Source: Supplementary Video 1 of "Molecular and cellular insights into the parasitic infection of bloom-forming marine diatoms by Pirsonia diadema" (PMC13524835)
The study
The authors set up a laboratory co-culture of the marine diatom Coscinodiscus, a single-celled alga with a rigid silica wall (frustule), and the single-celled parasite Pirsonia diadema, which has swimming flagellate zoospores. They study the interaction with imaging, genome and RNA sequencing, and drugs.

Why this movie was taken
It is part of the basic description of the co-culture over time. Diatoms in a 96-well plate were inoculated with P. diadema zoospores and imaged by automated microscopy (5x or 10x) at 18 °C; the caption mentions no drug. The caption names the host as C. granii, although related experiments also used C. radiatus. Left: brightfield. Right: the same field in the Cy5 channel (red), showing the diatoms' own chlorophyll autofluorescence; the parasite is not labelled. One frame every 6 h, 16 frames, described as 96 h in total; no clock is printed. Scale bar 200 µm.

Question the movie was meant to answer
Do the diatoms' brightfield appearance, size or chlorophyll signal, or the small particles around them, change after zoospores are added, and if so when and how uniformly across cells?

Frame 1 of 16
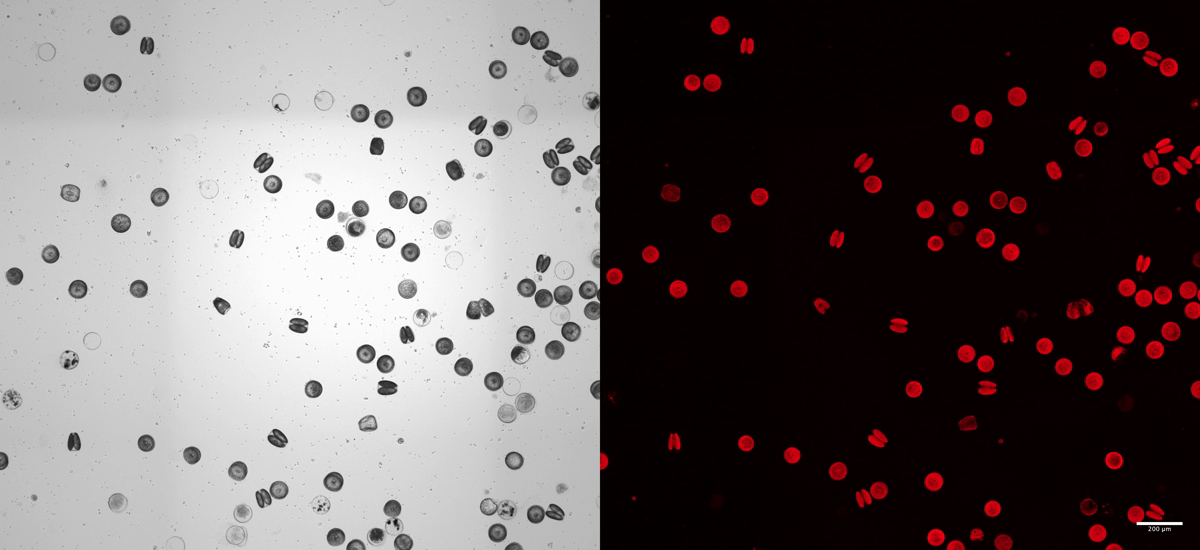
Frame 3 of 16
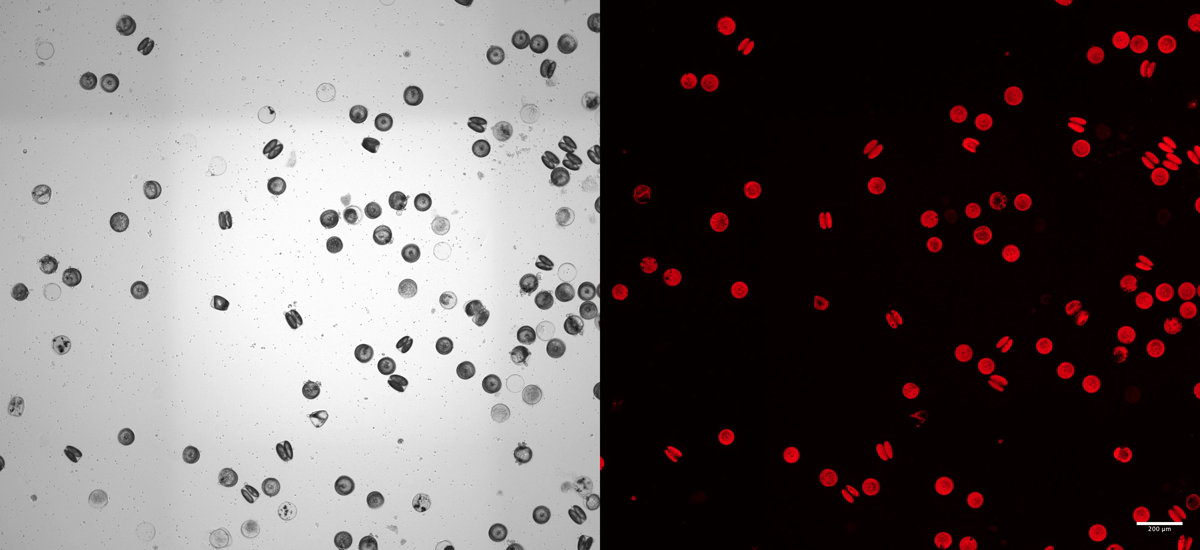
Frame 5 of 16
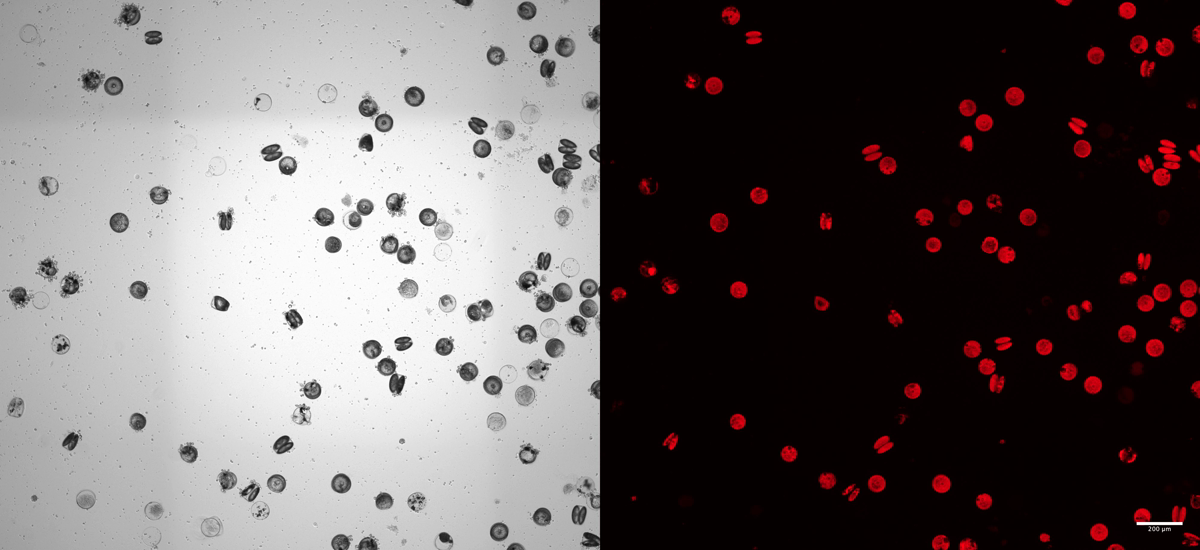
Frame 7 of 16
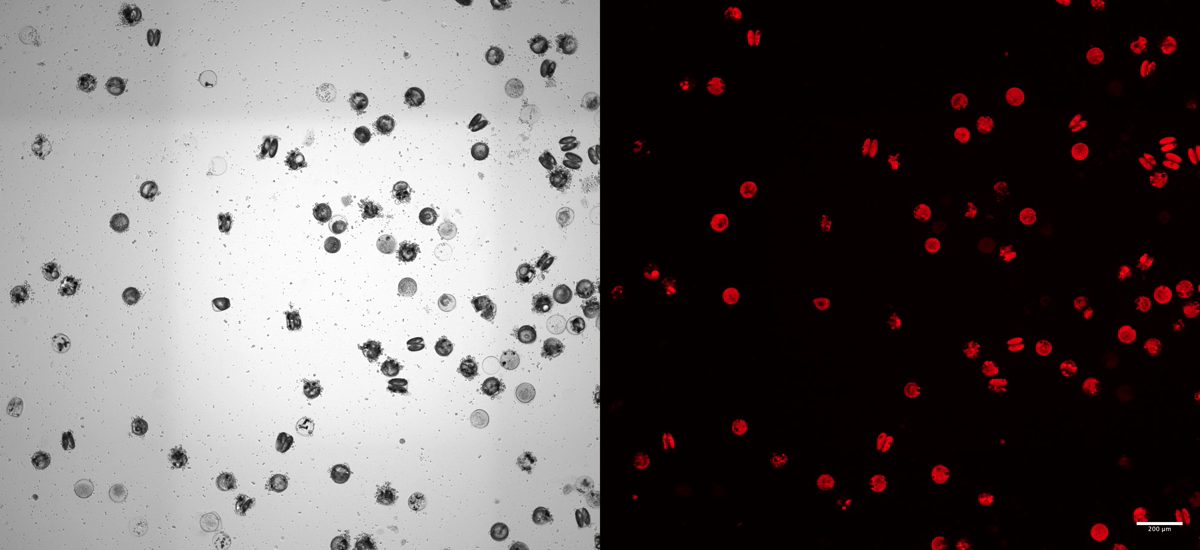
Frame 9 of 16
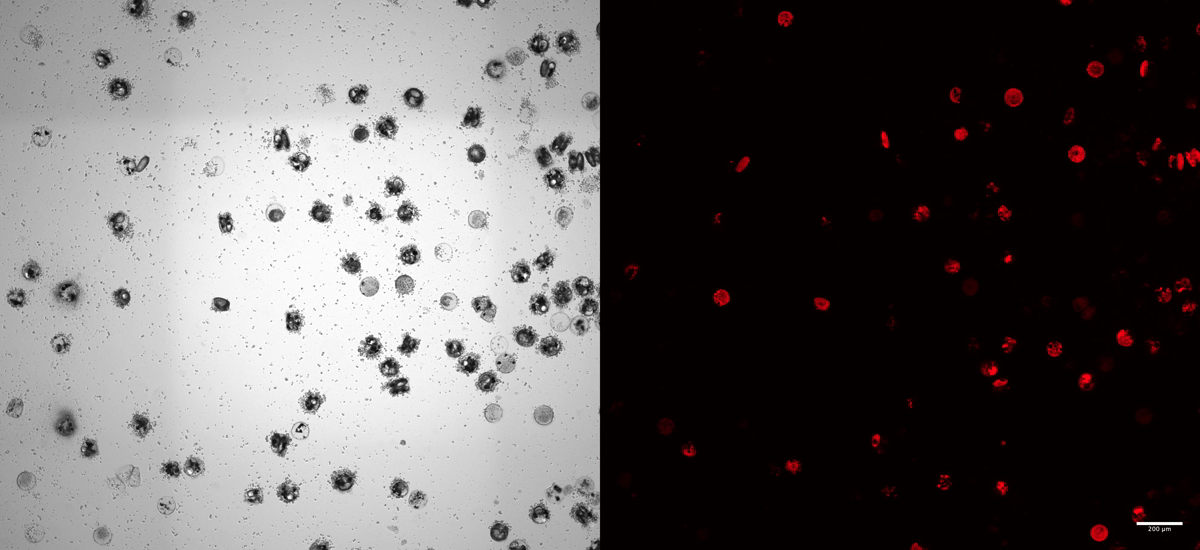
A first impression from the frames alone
Hosts whose protoplast has pulled away from the frustule stay nearly free of auxosomes while full neighbours are consumed. Seen: these diatoms already show contracted contents in the first frames and stay almost bare through about 42-48 h, when nearby full hosts are heavily fringed. The one above the centre keeps strong chlorophyll without a thick fringe until about 72 h. The one in the upper-centre cluster keeps dim, contracted contents to the end and gains only a few specks. Established: in other studies Pirsonia pushes a pseudopod through the frustule to reach the cytoplasm. Inference: a gap between wall and plasma membrane, or altered surface or exudate cues from a stressed cell, may block attachment or penetration. If so, contraction would act as a passive refuge. The notes mention single bare cells but not the shared pattern. The sample is small, and the cells may simply be dying and unattractive.

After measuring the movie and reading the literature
Shrunken diatoms infected late, but not clearly protected
Three diatoms picked out for their shrunken contents did stay free of parasites longer than most neighbours, but one was already nearly without pigment at the start, the other two gained parasites in the end, another shrunken cell was infected early, and a few full cells were just as late.

Pirsonia zoospores settle on Coscinodiscus, grow into a dark fringe of feeding bodies and consume the host. The first reader saw three shrunken hosts stay bare and proposed that shrinkage is a passive refuge. That cause cannot be tested here: there is one well, no viability dye, no blinded scoring and no manipulation, and the cells were chosen for being bare.

The delay in fringing is real; shared protection is not shown. Cell 1 has an obvious gap and never gains a fringe, but is already dim in frame 1 (21 against about 120-150) and stays so. It was probably non-viable, an inference from pigment: 7 of 12 other dim hosts likewise never grew by 25%, though 5 did. Cell 2 is full in frames 1-2, retracts from frame 3, gains a few bodies from frames 7-8, falls below half its pigment by frame 13 and releases a plume at 14. Cell 3 is bare to frame 8 and thickly fringed by 10. So 2 of 3 named cells were attacked.

Among 58 full hosts the first thick fringe came at a median of frame 8; 10 came at 9 or later, and 3 by eye (5 by area) at 10 or later. One was still fluorescent at frame 16. Of five pigmented contracted hosts scored, three were late (cells 2, 3 and an edge cell), one pair was attacked at frames 6-8 and one cell at frame 3. Another ruptured.

Some measurements go against my reading. By eye, two random hosts would both be this late with probability 0.0056, and only 4 of 58 full hosts kept half their pigment as long as cells 2 and 3. Both figures are post hoc. Group tests disagree: p=0.15 by eye, 0.052 with the edge cell, 0.43, 0.029 and 0.056 at three area thresholds, 0.36 for pigment loss. The 0.029 rests partly on a broken track for a visibly infected cell. A delay is therefore possible; a refuge is not supported.

A gap that blocks penetration fits poorly, because attachment is what is late and cell 3 is fringed despite its gap. Related work leans the other way: a plasmolysis-inducing carboline raises oomycete infection of C. granii, and extracts of light-stressed diatoms attract chytrid zoospores.

The source paper reports no resistant diatoms and attributes incomplete infection to non-viable hosts. Its figures could not be opened; the supplement pages viewed are a reporting summary.

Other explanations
R1. Living, contracting hosts are attacked later through altered surface or exudate (about 20-25%). For: cells 2, 3 and the edge cell, 3 of 5 pigmented contracted hosts scored. Against: the pair and (521,355), 2 of 5, are on time or early; tests change with threshold (p 0.029 to 0.43). (521,355) may have been infected before frame 1, so it is not a clean counterexample.
R2. The gap itself blocks penetration (about 5%). Against: cell 3 keeps a gap yet is thickly fringed by frame 10 and loses its pigment. A gap should block feeding after attachment; what is delayed is attachment. Penetration is not visible at this resolution.
R3. Side-on view or local position hides or delays bodies (about 5%). Against: side-on host (298,325) is fringed by frame 6. Local zoospore density was not measured.
Size is not related to onset among 58 full hosts: rho -0.06, p=0.65.

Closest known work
Nearest: PMC13524835 (opened), the same experiment; explains incomplete infection by non-viable hosts and reports no resistance. Left as new, if real: a possible delay in living contracted hosts, from 3 of 5 cells.
PMC6821873 (opened, passages): Lagenisma on Coscinodiscus granii; algal carbolines cause plasmolysis-like detachment and one of them, 4-CTC, raised infection. Same host, other parasite, opposite direction; contraction itself was not the variable.
PMC5334607 (opened, passages): extracts of light-stressed diatoms attracted the most chytrid zoospores; other hosts and parasites, extracts rather than intact cells.
PMC11644330 (opened, passages): temperature and Lagenisma in C. granii; nothing on contracted cells in the passages found.
Older Pirsonia papers were not reached by the searches.

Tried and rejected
Annulus fringe scores failed the positive control: 43 of 58 full hosts never crossed threshold; the gap-onset correlation from it (rho 0.23, p=0.065, n=66) is therefore not used, though its direction favours the reader. Area growth is threshold-dependent, confused by touching cells and plumes (cell 2 reads 5.4 at frame 14), and 7 of 58 full-host tracks end before frame 10. Cell 1's automatic track broke after frame 7; it was followed by eye. Size as a cause: no relation. Sexual or resting stage as the cause of contraction: one search, nothing usable.

